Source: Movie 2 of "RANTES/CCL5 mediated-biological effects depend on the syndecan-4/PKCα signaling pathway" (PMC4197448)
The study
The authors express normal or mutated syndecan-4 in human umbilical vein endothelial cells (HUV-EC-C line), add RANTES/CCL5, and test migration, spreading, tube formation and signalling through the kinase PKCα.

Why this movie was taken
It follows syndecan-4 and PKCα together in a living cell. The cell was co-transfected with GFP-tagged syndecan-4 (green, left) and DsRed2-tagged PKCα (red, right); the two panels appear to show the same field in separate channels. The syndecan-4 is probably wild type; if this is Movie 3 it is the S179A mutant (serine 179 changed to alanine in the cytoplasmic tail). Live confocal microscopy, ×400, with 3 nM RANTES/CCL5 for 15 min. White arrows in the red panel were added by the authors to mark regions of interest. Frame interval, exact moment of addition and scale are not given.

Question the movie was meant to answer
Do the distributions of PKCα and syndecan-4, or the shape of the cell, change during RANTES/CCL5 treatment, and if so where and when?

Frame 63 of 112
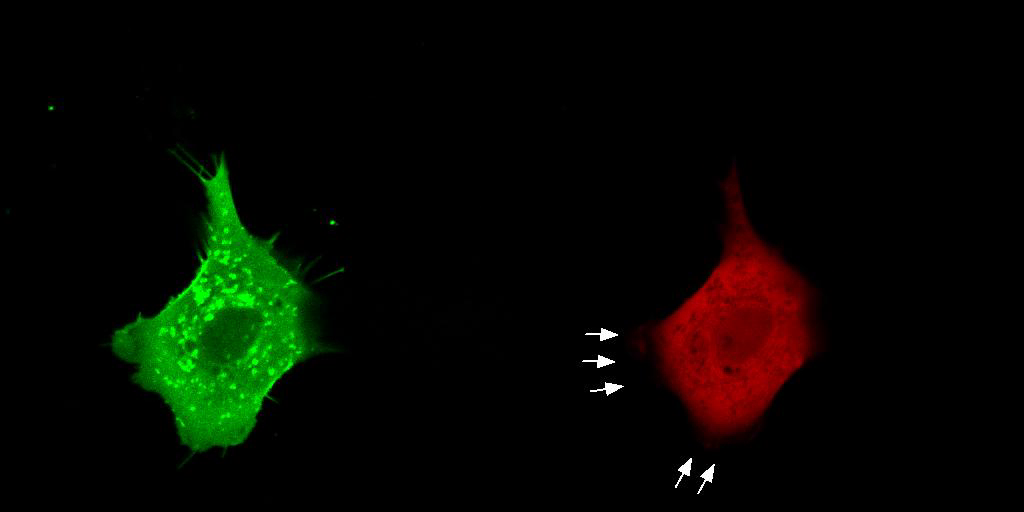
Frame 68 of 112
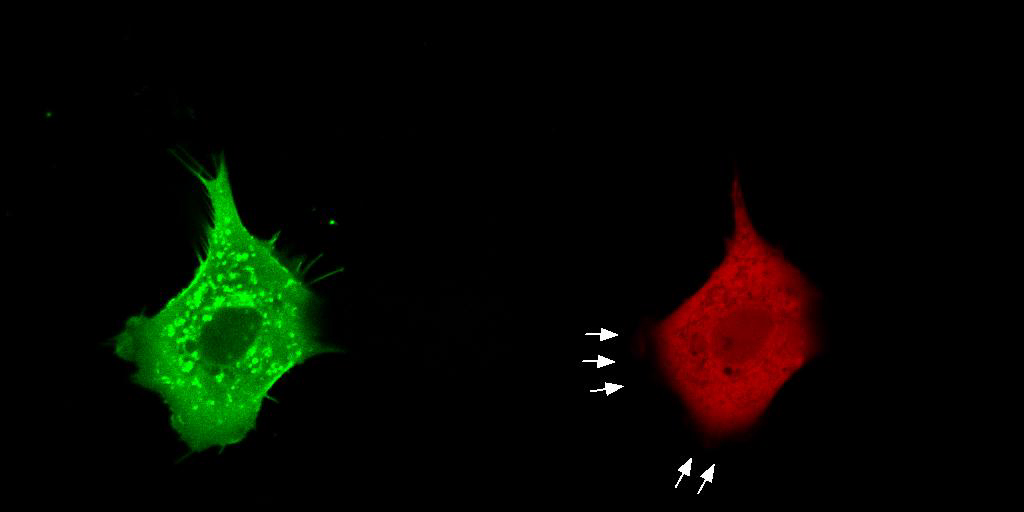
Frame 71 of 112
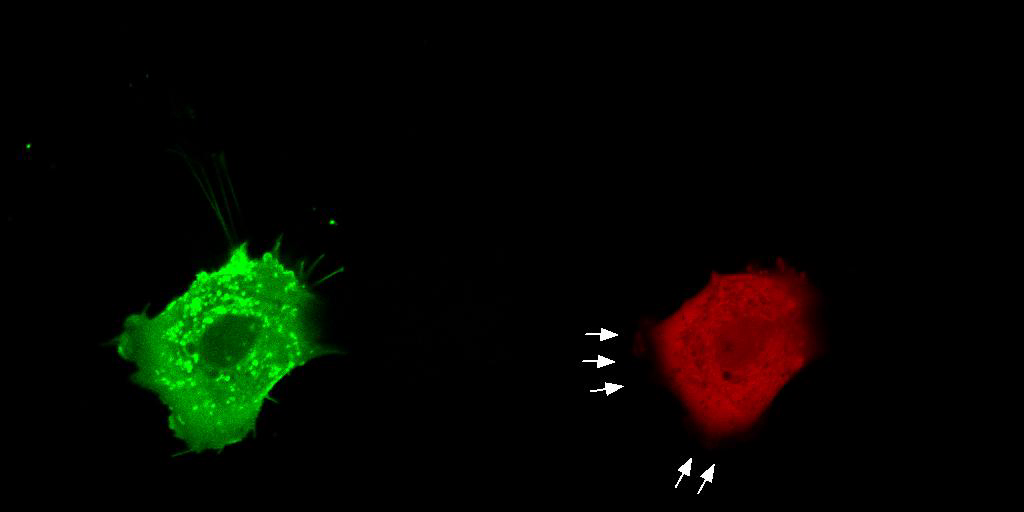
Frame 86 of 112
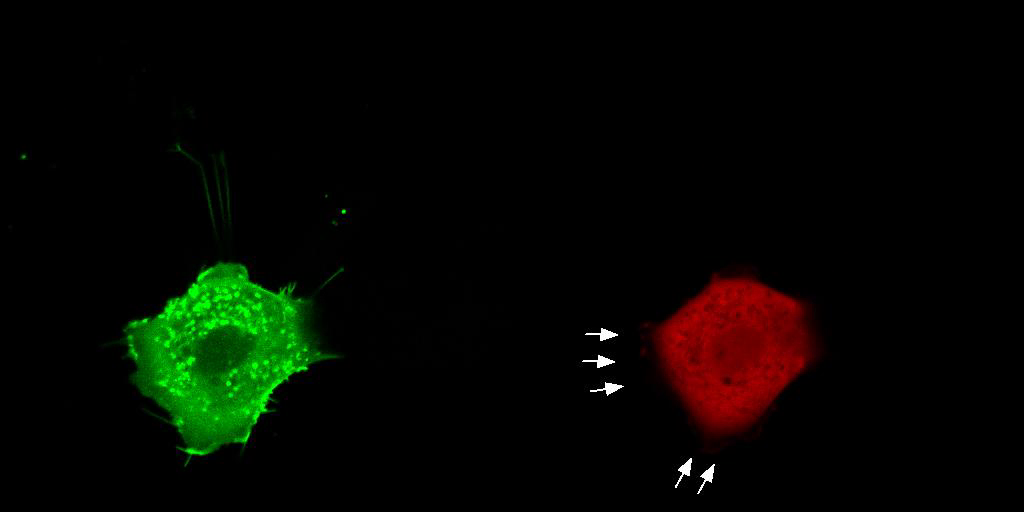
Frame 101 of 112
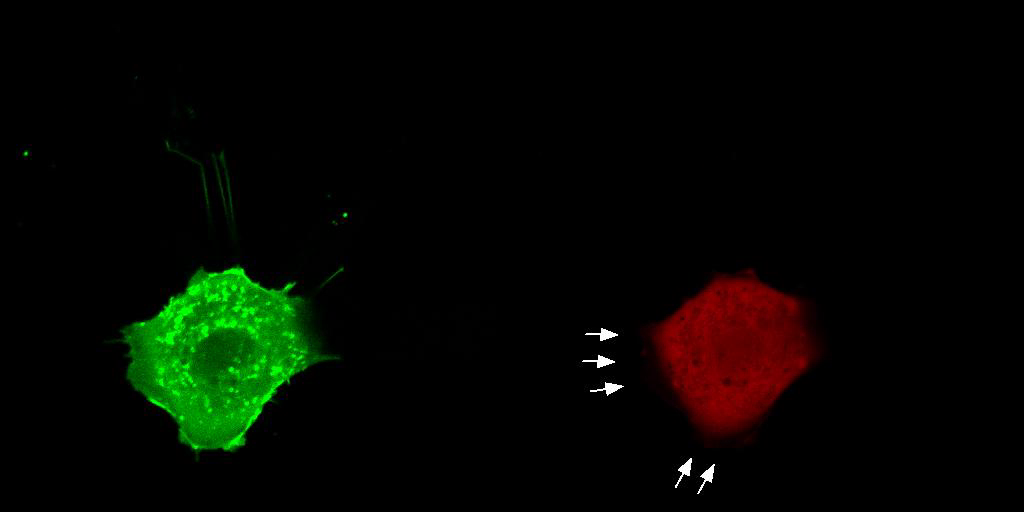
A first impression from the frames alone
Discrete PKCα-channel spots appear on the side-lobe edge just after the long process is lost. Seen: the side lobe is faint and collapsing in PKCα at frames 67-71. By frame 73 two or three separate PKCα-channel spots line its outer edge, with a nearly PKCα-free gap between them and the cell body, and syndecan-4 brightens on the same edge. The spots are clearest at 73-82 and then fade. The long process retracted between 68 and 71. Inference: recoil of the process may have triggered ruffling elsewhere through slackened membrane, a tension drop or calcium entry, with brief PKCα recruitment. The dark gap argues against simple flow of cytosol through an evenly thick lobe. Cytosol trapped in a raised ruffle still fits, and the order of events in one cell may be coincidence.

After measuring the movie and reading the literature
Edge PKCα spots precede and outlast process retraction
In one cell, small PKCα spots brighten on a ruffling edge after a long process snaps back, but weaker ones were already there, a second cell forms similar spots while keeping its process, and the authors themselves arrowed this edge signal.

The decisive tests cannot be run here: there is one retraction, no free-protein or calcium marker and no untreated movie. What follows concerns order and recurrence, not cause.

The cell is the wild-type syndecan-4 cell of Movie 2; it matches Fig. 5C, including its retraction fibres. The first reader's spots are real. After the long process disappears between frames 68 and 71, two or three PKCα maxima line the left lobe, strongest at 76-81, with a dim gap behind them and a bright syndecan-4 rim. Prominence climbs to about 0.6 of the cell-body signal, then decays, with a remnant visible to about frame 101.

The claimed order fails in this one event. The same lobe already carried a syndecan-4 crescent with a PKCα maximum at 53-58 and a PKCα streak at 61-68, with the process still attached. These reach 0.28, so retraction is followed by a doubling, not a first appearance. The lower lobe lights up at 58-61, faintly at 78-81, and again at 106-111. Only 45 images are distinct.

In Movie 3, one S179A cell develops a bead and streaks of PKCα on its edge, separated from the body, rising from 66 to 81 and fading by 101, while its process remains. That meets the condition "spots without retraction" once; it gives no frequency. The similar peak position in both files would also fit a response timed by the chemokine. A neighbour with almost no green signal forms PKCα-bright lobes, some above its own median. Movie 4 shows no such spots by eye, but is noisier and the detector failed there.

I favour ruffling or folding of a thin lobe. A fold doubles the membrane and holds more cytoplasm in the optical section, so both channels brighten; published ruffles are about 0.8 µm thick. Lobe spots stay at or below about 0.7 of body level, unlike the rim after TPA. Against this, red contrast exceeds green contrast, as recruitment would give. Display clipping and compression, with a block border cutting the spots at x=640, exaggerate the gap. Bleed-through is unlikely because bright vesicles are dark in red. Real recruitment is therefore undecided.

The source paper already reports and arrows PKCα on these edges as translocation. Timing relative to retraction is all that is left, and the movie contradicts it as a trigger. Long-range coupling between cell edges is in print in general form (abstracts only). I rate this low.

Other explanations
1) RANTES/syndecan-4-driven PKCα recruitment to ruffles (authors' reading). For: fractionation blot, co-localised rim, no effect reported with empty plasmid, a TPA control with a true rim, similar peak position in Movies 2 and 3. Against: lobe spots stay below body level and there is no thickness control. About 35-40%, compatible with a ruffle.
2) Retraction recoil starts the spots. Against: lobe signal at 56 and 63 comes first (1 of 1 event); Movie 3 spots arise without it (1 of 1 cell). About 3%. Recoil only amplifies an existing ruffle: for, the rise from 71 to 78; not testable further. About 10-15%.
3) Focus shift. A large focus or gain change occurs at frames 21-33, but from 66 to 86 cell-body red is steady (121-137). About 10% as a contributor.
4) Codec artefact: sharpens edges, but cannot alone make spots that track the green rim over several distinct images. Under 5% as sole cause.
5) GFP bleed-through: under 3%.

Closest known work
Nearest, opened: PMC4197448 (source): same cell, same edge signal; only the timing and fading are left, in one cell.
PMC12752515 (opened, passages): GFP-Rap2a accumulates on retracting lamellipodial ruffles, 60 ruffles in 10 cells; same kind of transient ruffle enrichment, different protein.
PMC8042924 (opened, passages): ruffles average 0.83 µm thick and intensities are normalised to a cytosol region; supports the geometry argument, not PKCα.
Not opened, abstract openings only: PMC4900667 (membrane tension as long-range inhibitor of actin assembly in neutrophils); PMC13279283 (long-range Rho-Rac activation, contractility triggering Rac at a distance); PMC6863396 (low membrane tension and rear retraction); PMC1131895 (PKCα is mostly cytoplasmic and translocates on activation).

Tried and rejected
First crops were on the wrong side of the red cell and ignored. A detector of detached red maxima was run on all two-channel movies: it finds the visible spots in Movies 2 and 3, but also internal maxima beside vacuoles and, in Movie 4, probable false positives near a dim nucleus, so its Movie 4 values were discarded and its absence there is by eye only. The a check version excluded maxima above 0.8 of body level, so the brightness ceiling is taken from the uncapped lobe profiles. It also flags maxima near the process of the Movie 3 cell at frames 6-8 (0.72-0.77) and 31-48 (0.4-0.6); these were not examined closely. A constant maximum at (108,331) in a check is an arrow fragment. Searches gave no paper reporting PKCα spots at a distant edge after process loss.

